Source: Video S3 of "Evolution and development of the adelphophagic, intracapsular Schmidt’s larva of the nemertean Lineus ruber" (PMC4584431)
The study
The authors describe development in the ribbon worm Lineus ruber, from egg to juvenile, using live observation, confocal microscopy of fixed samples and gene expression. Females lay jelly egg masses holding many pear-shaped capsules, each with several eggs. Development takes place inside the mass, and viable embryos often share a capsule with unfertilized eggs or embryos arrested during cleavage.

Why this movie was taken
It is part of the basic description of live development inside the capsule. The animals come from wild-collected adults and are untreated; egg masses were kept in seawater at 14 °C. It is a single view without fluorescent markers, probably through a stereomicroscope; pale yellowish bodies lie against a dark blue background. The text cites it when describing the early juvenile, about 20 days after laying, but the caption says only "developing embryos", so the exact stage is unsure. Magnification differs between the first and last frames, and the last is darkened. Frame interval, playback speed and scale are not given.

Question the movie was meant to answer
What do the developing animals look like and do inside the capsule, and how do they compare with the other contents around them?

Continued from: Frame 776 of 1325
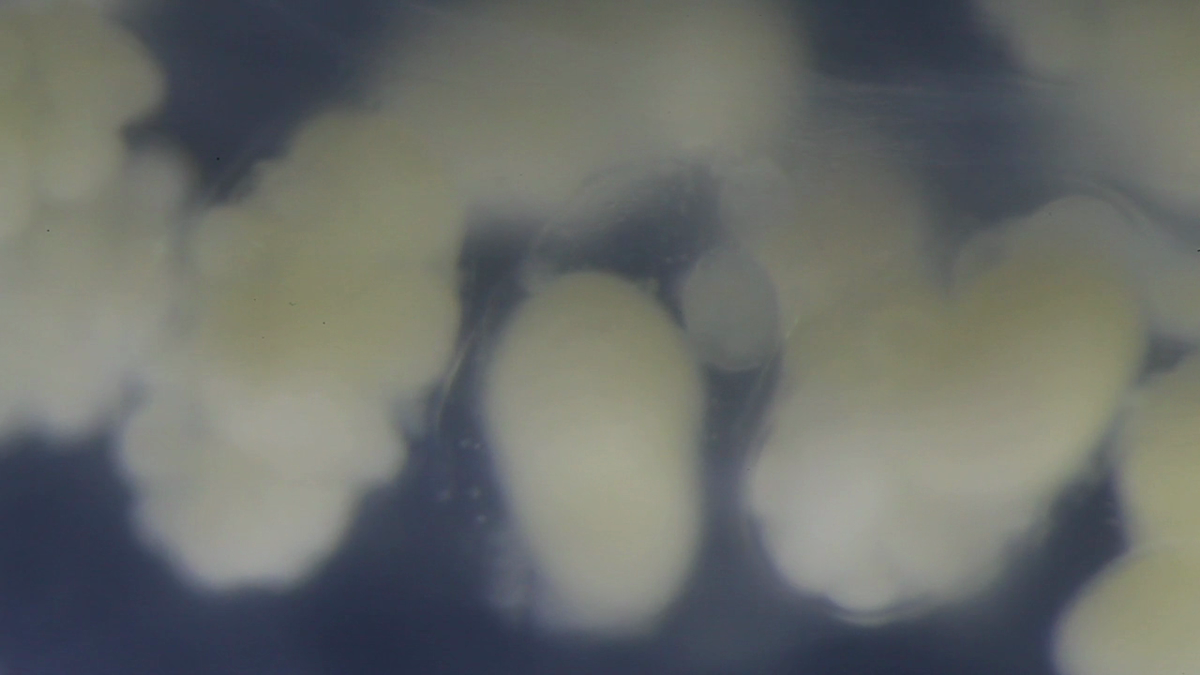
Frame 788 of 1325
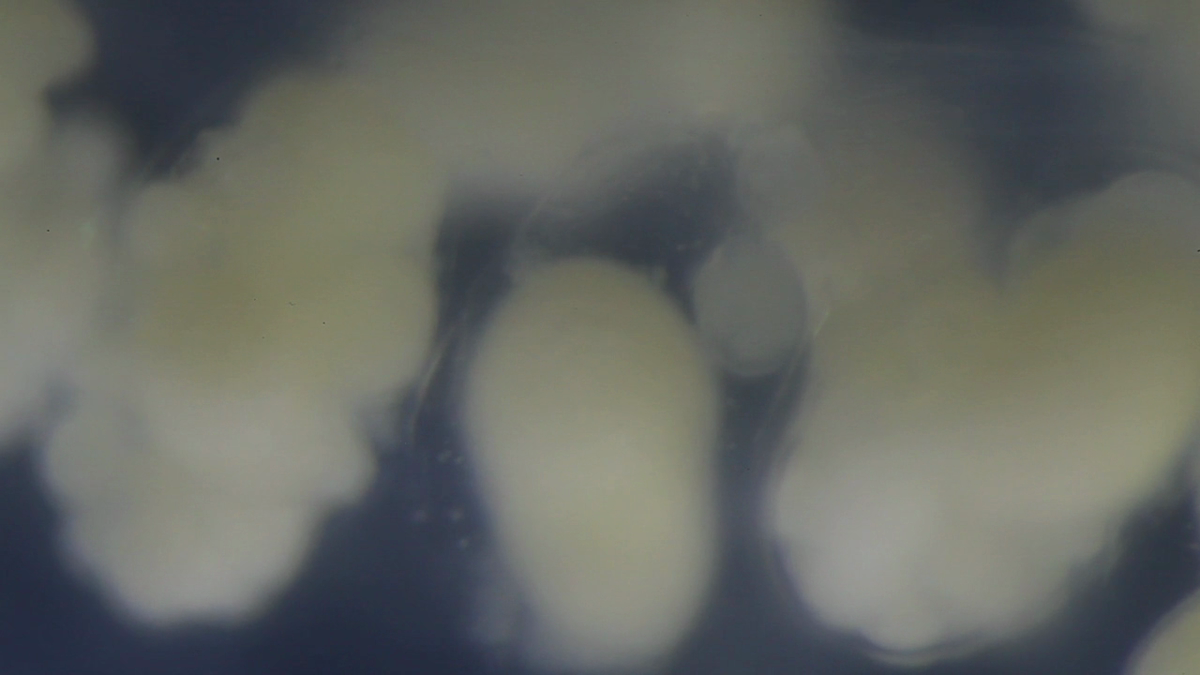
The animals still hold their posture, with no turning, bending or swallowing that can be separated from the continuing rise in magnification. The central animal and the clear round body beside it enlarge by about the same proportion, so the animal is not swelling or taking in yolk. It keeps its shallow waist, and its bent neighbour keeps the same notch above the lobed nurse-egg cluster. Granules beside the central animal also spread apart without rearranging, so no ciliary stirring is resolved.

The overlapping bodies at the row's end are now mostly outside the view, so any further turning there cannot be followed. Margins on animals and clusters soften together, probably through focus, which would hide a beating ciliary fringe or a thin body wall. This quiet stretch is therefore compatible with a pause or with very slow rolling, and does not show that the animals are inactive.

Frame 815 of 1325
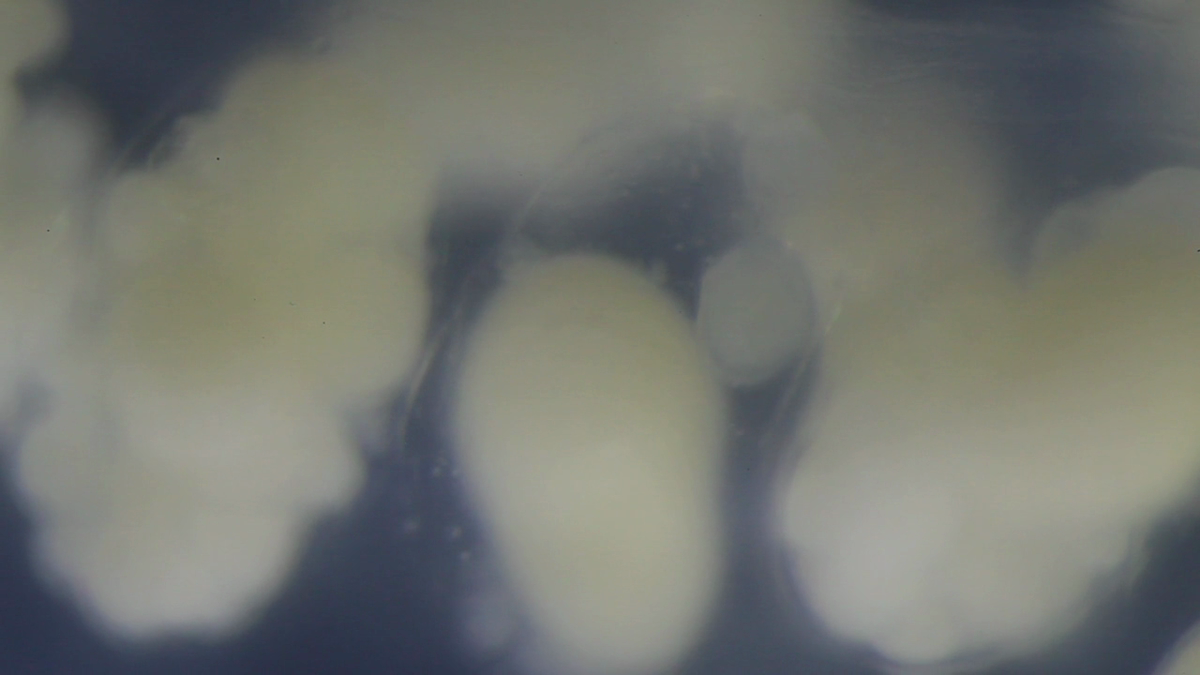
The animals show no clear bending, swallowing or swimming. Most of the enlargement is a further modest rise in magnification: the central animal, the clear round body and the gaps between bodies all grow by a few per cent, then nearly stop changing in the second half. The central animal's flank toward the clear body becomes slightly straighter, so its waist is now barely visible. This may be a little more slow rolling, but the softened edge makes it uncertain.

The clear body comes into better focus as a smooth, translucent sac pressed between the animal and its neighbour, and once the enlargement is allowed for it slips slightly further down into that gap. Lacking visible yolk or a body axis, it fits a fluid-filled vesicle or yolk-depleted embryo better than part of either animal. The bent neighbour keeps its notch and the nurse-egg cluster beneath it keeps its lobes, so close contact still gives no evidence of feeding. Granules shift only slightly, too little to demonstrate ciliary flow.

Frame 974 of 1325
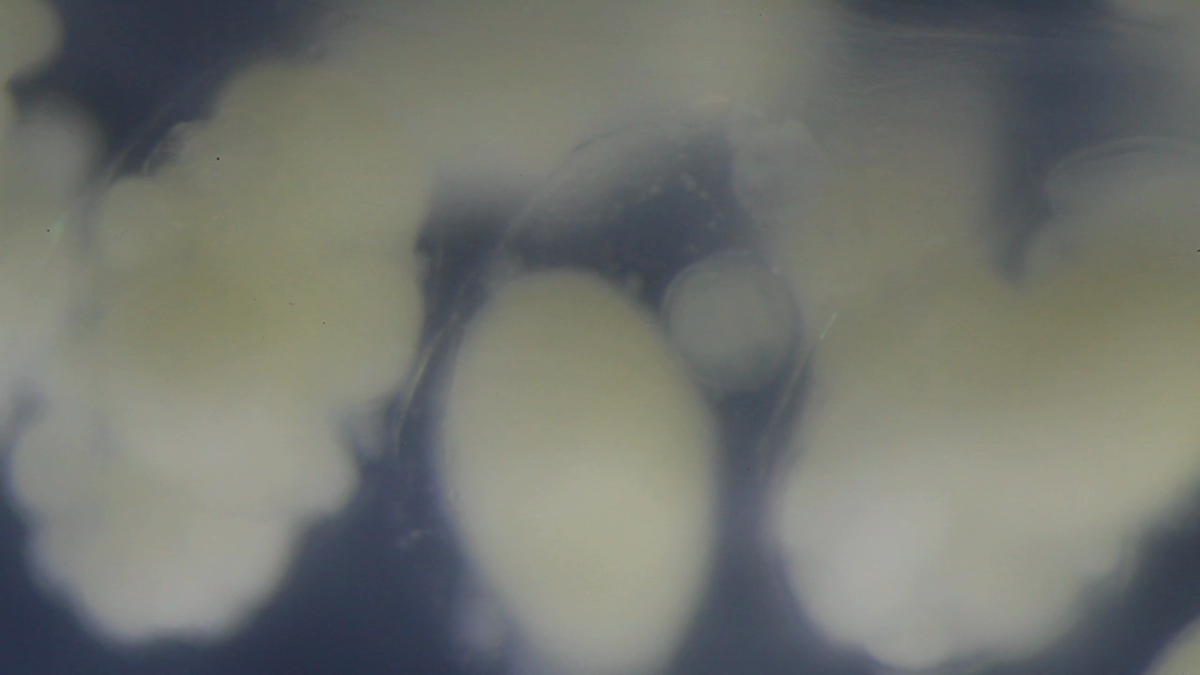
The central animal resumes slow turning while the knobbly clusters stay essentially in place, apart from a brief jolt that shifts everything together and back. Its waist disappears early in the interval as the flank below the clear body bulges outward, and the trunk becomes a full, tapered oval. The opposite flank later spreads over most of the nearby granules, so their loss from view need not mean they were swallowed. Rolling a bent, yolk-filled trunk so that its curve faces the viewer would explain this, probably by ciliary drive, though relaxation or shifting of the body wall could contribute. The smooth progression shows no twitch.

The clear body moves toward the animal, mostly late, and rounds up beside its now-sloping upper flank. Clusters shift much less, so the animal probably makes room for it or drags it through contact or fluid flow; it need not be moving itself. A slight focus change sharpens a rim around its paler interior, so an envelope around a yolk-poor egg or failed embryo is now plausible. No feeding is visible.

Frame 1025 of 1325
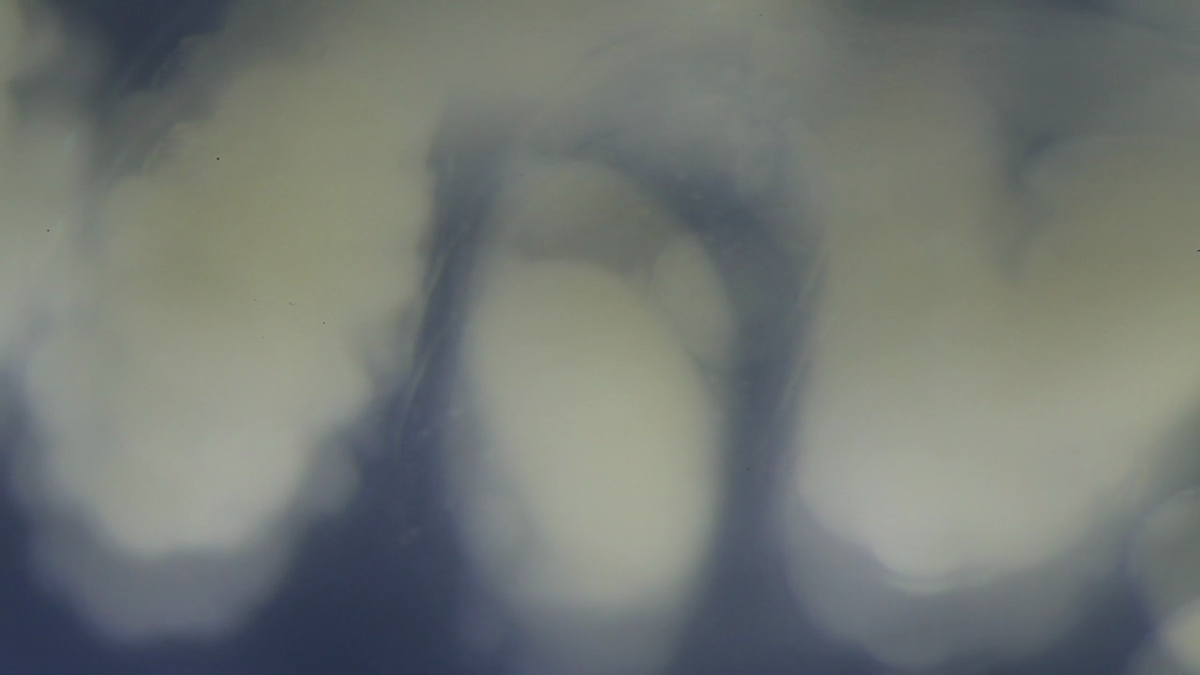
The central animal shows no clear turning or bending through most of this interval: its full, tapered oval persists beside the clear round body, which creeps a little further along its sloping flank toward its upper end, and the clusters keep their lobes. The slow roll seen earlier has therefore paused or become too slight to resolve.

The later, rapid change is almost certainly a dissolve into another view, because animal and clusters acquire offset, see-through duplicates together. The apparent cap above the trunk is therefore not an emerging head, nor is the pale margin below the clusters dissolving yolk. The lens within the clear body lies where that body overlaps the incoming animal's flank, so it is not evidence of swallowing or of internal structure.

The incoming animal's outline differs slightly from the outgoing one beyond the offset shared with the clusters, probably because it has reoriented in the meantime. The time skipped is unknown, so this gives no turning speed and cannot separate ciliary rolling from muscular bending.

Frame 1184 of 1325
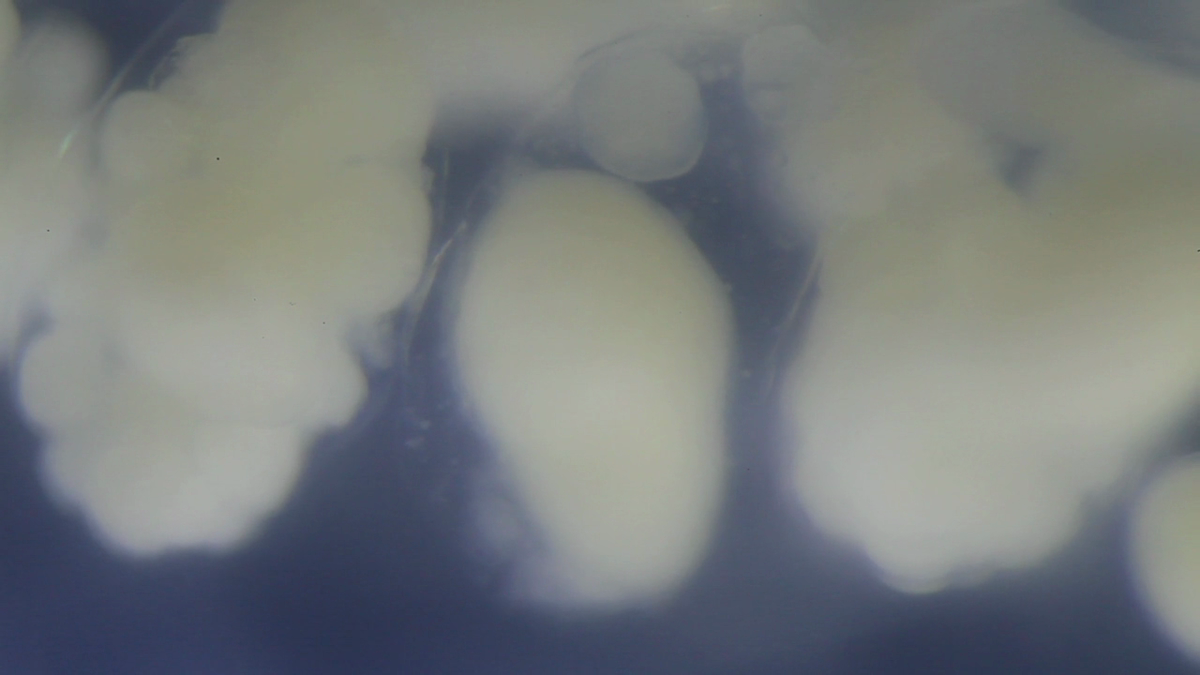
The central animal turns only slightly once the new view is complete, probably continuing its slow roll. It remains an opaque, tapered oval, but its upper flank on the side of the large bent neighbour gradually forms a shoulder, with a shallow inward curve below. Its opposite lower flank also looks a little more drawn in. Ciliary rolling of a slightly bent trunk fits this gradual change, although mild body-wall contraction could add to it.

The clear round body, probably the one seen before, now lies above the animal's upper end instead of on its flank, so its largest move happened in the time the dissolve skipped. In the new view it drifts about a quarter of its width further, away from the large bent neighbour, well beyond the shift of the clusters. Fluid stirred by cilia or contact with the turning animal could carry it. As focus improves, it resolves into a pale sphere with a fine, complete rim, supporting an enveloped, yolk-poor egg or arrested embryo, though a vesicle remains possible.

The fuzzy material along the animal's lower flank persists and includes a rounded, pale lump; it could be debris or loosened larval epidermis. A late jolt moves the whole preparation together and is not swimming. The clusters' lobes become sharper but are not consumed.

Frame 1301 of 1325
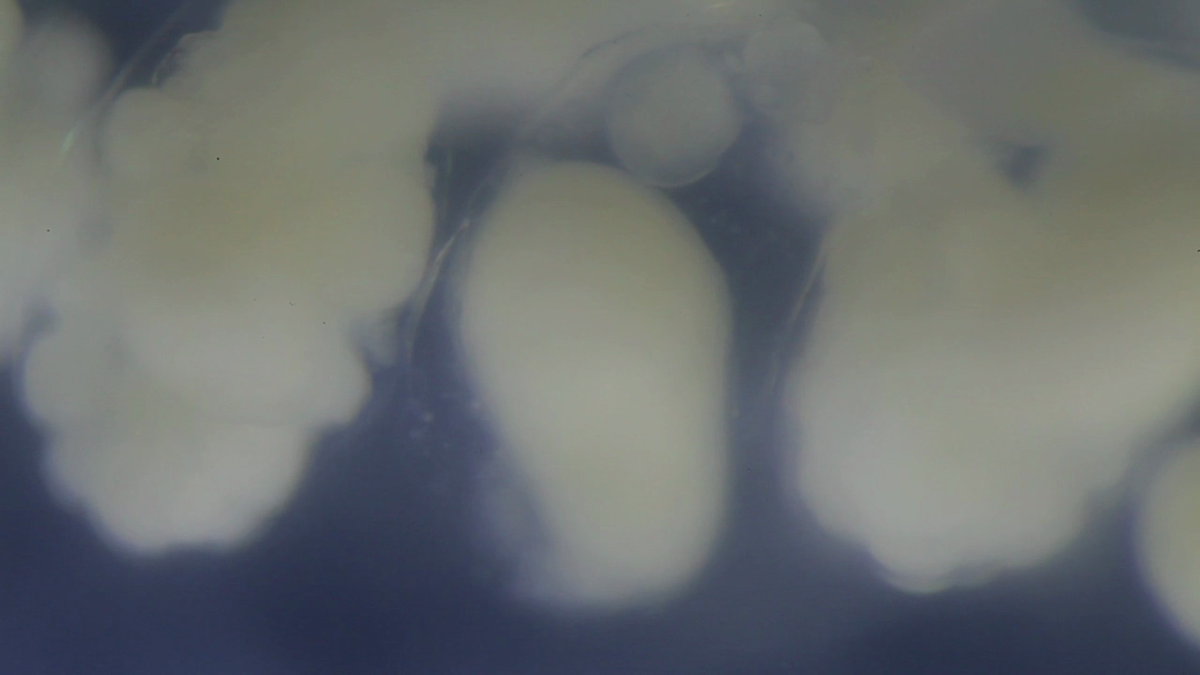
The central animal nearly holds its posture. Its opaque, tapered trunk keeps the shoulder and shallow inward curve below it, with at most a slight softening of the shoulder, so the slow roll has probably paused or become too slow to resolve. Sustained muscle tone could also hold this form.

The clear sphere, however, reverses. Early in the interval it stops moving away from the large bent neighbour, then creeps steadily back toward it by about a fifth of its own width, relative to the clusters, while its diameter and complete rim stay the same. Because the trunk scarcely turns, my suggestion that contact with it drags the sphere is weaker. Weak currents from a ciliated epidermis could carry it, but the reversal comes just as the whole preparation settles from a jolt, so disturbed fluid or a membrane pulling the sphere back is an equally good guess; no beating is visible, and the sphere's own cilia cannot be excluded. An intact rim still fits an enveloped egg or arrested embryo.

The clusters keep their lobes and nothing is swallowed. The late darkening affects everything together, so it isn't pigmentation or yolk loss.

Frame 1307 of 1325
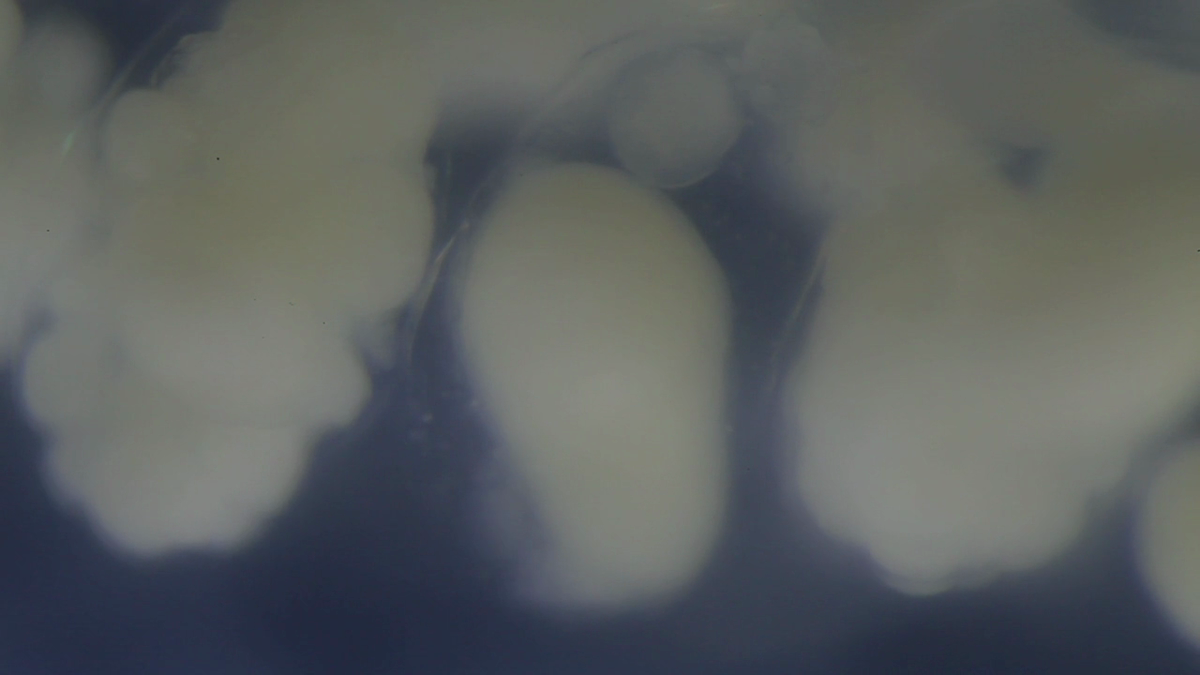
The animals do nothing that can be resolved over these six frames. The central animal keeps its opaque, tapered trunk, shoulder and shallow inward curve, and the large bent neighbour and the nurse-egg clusters keep their outlines, with the same number and arrangement of lobes. The clear sphere stays at the central animal's upper end with its rim intact. Any further drift is too small to separate from the slight shift shared by everything in view, so this interval neither supports nor weakens the guess that ciliary currents carry it.

The steady dimming affects embryos, clusters and surrounding fluid alike and is the movie fading out, so it says nothing about yolk use, pigment or cell death. So short a stillness fits slow, intermittent ciliary rolling, but it would equally fit a body held by muscle tone. The clusters still show no sign of being eaten.

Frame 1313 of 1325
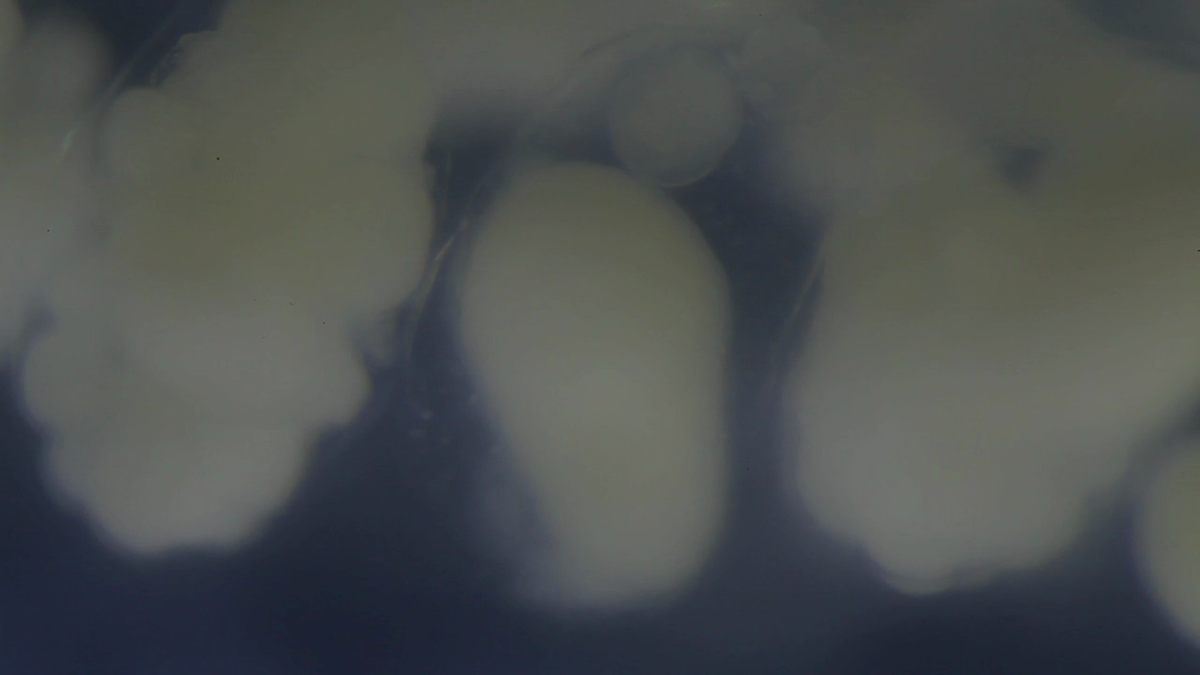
The animals show no resolvable turning, bending or feeding as the movie continues to fade out. The central animal keeps its shoulder and tapered trunk, and the fuzzy material along its lower flank stays attached or closely apposed, so this interval can't show whether it is debris or loosened larval epidermis. The nurse-egg clusters keep the same lobes and clefts. Their fainter internal boundaries follow the general loss of light and don't mean that eggs are fusing or giving up yolk.

The clear sphere remains beside the central animal's upper end with a complete rim, and any movement is no larger than the slight shift shared by its neighbours. Its earlier drift was slow enough that so few frames would probably not reveal it, so this stillness doesn't count against ciliary currents. It likewise leaves open whether cilia or muscle tone set the animal's posture.

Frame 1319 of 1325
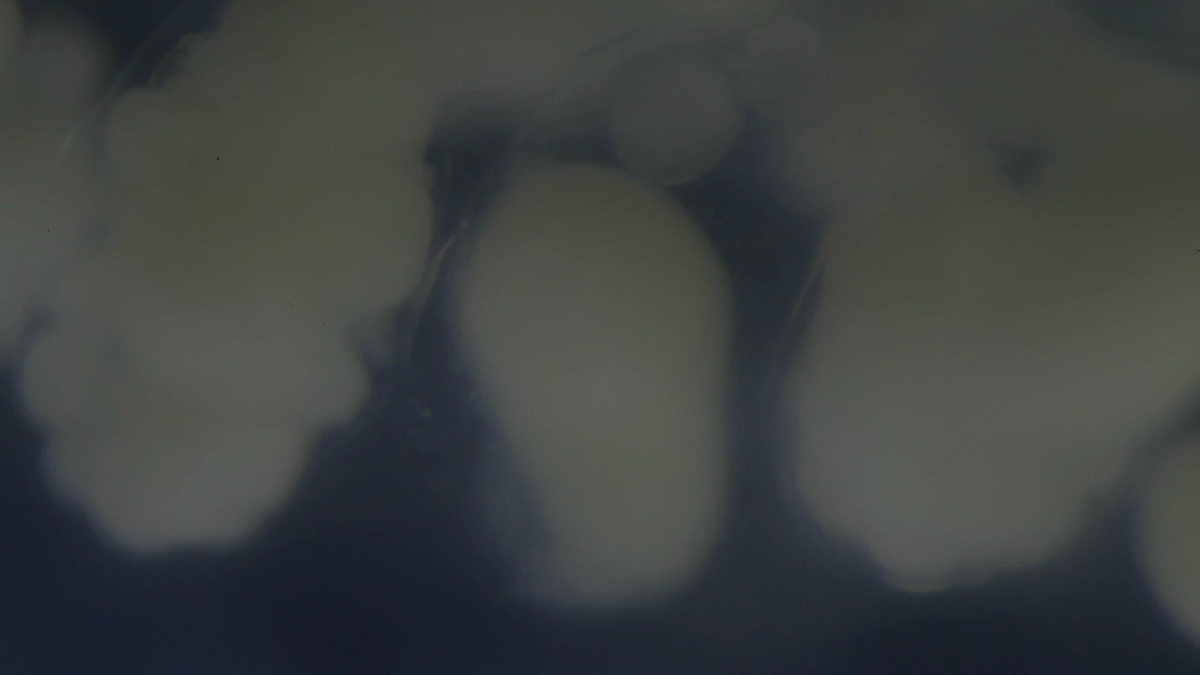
The animals do nothing resolvable over these six frames: the central animal keeps its shoulder and tapered trunk, its large bent neighbour holds its outline, and the nurse-egg clusters keep the same lobes. The clear sphere stays against the central animal's upper end with its rim still complete. The deepening darkness is the fade-out, so the fainter fuzzy material along the animal's lower flank isn't being shed or dissolved.

The small granules between that flank and the neighbouring cluster keep their arrangement, so no ciliary current is visible there. This doesn't rule out currents carrying the sphere earlier, since the granules may be held in jelly or on a membrane and the interval is very short. Whether cilia or muscle tone set the animal's posture remains open, and no feeding is seen.

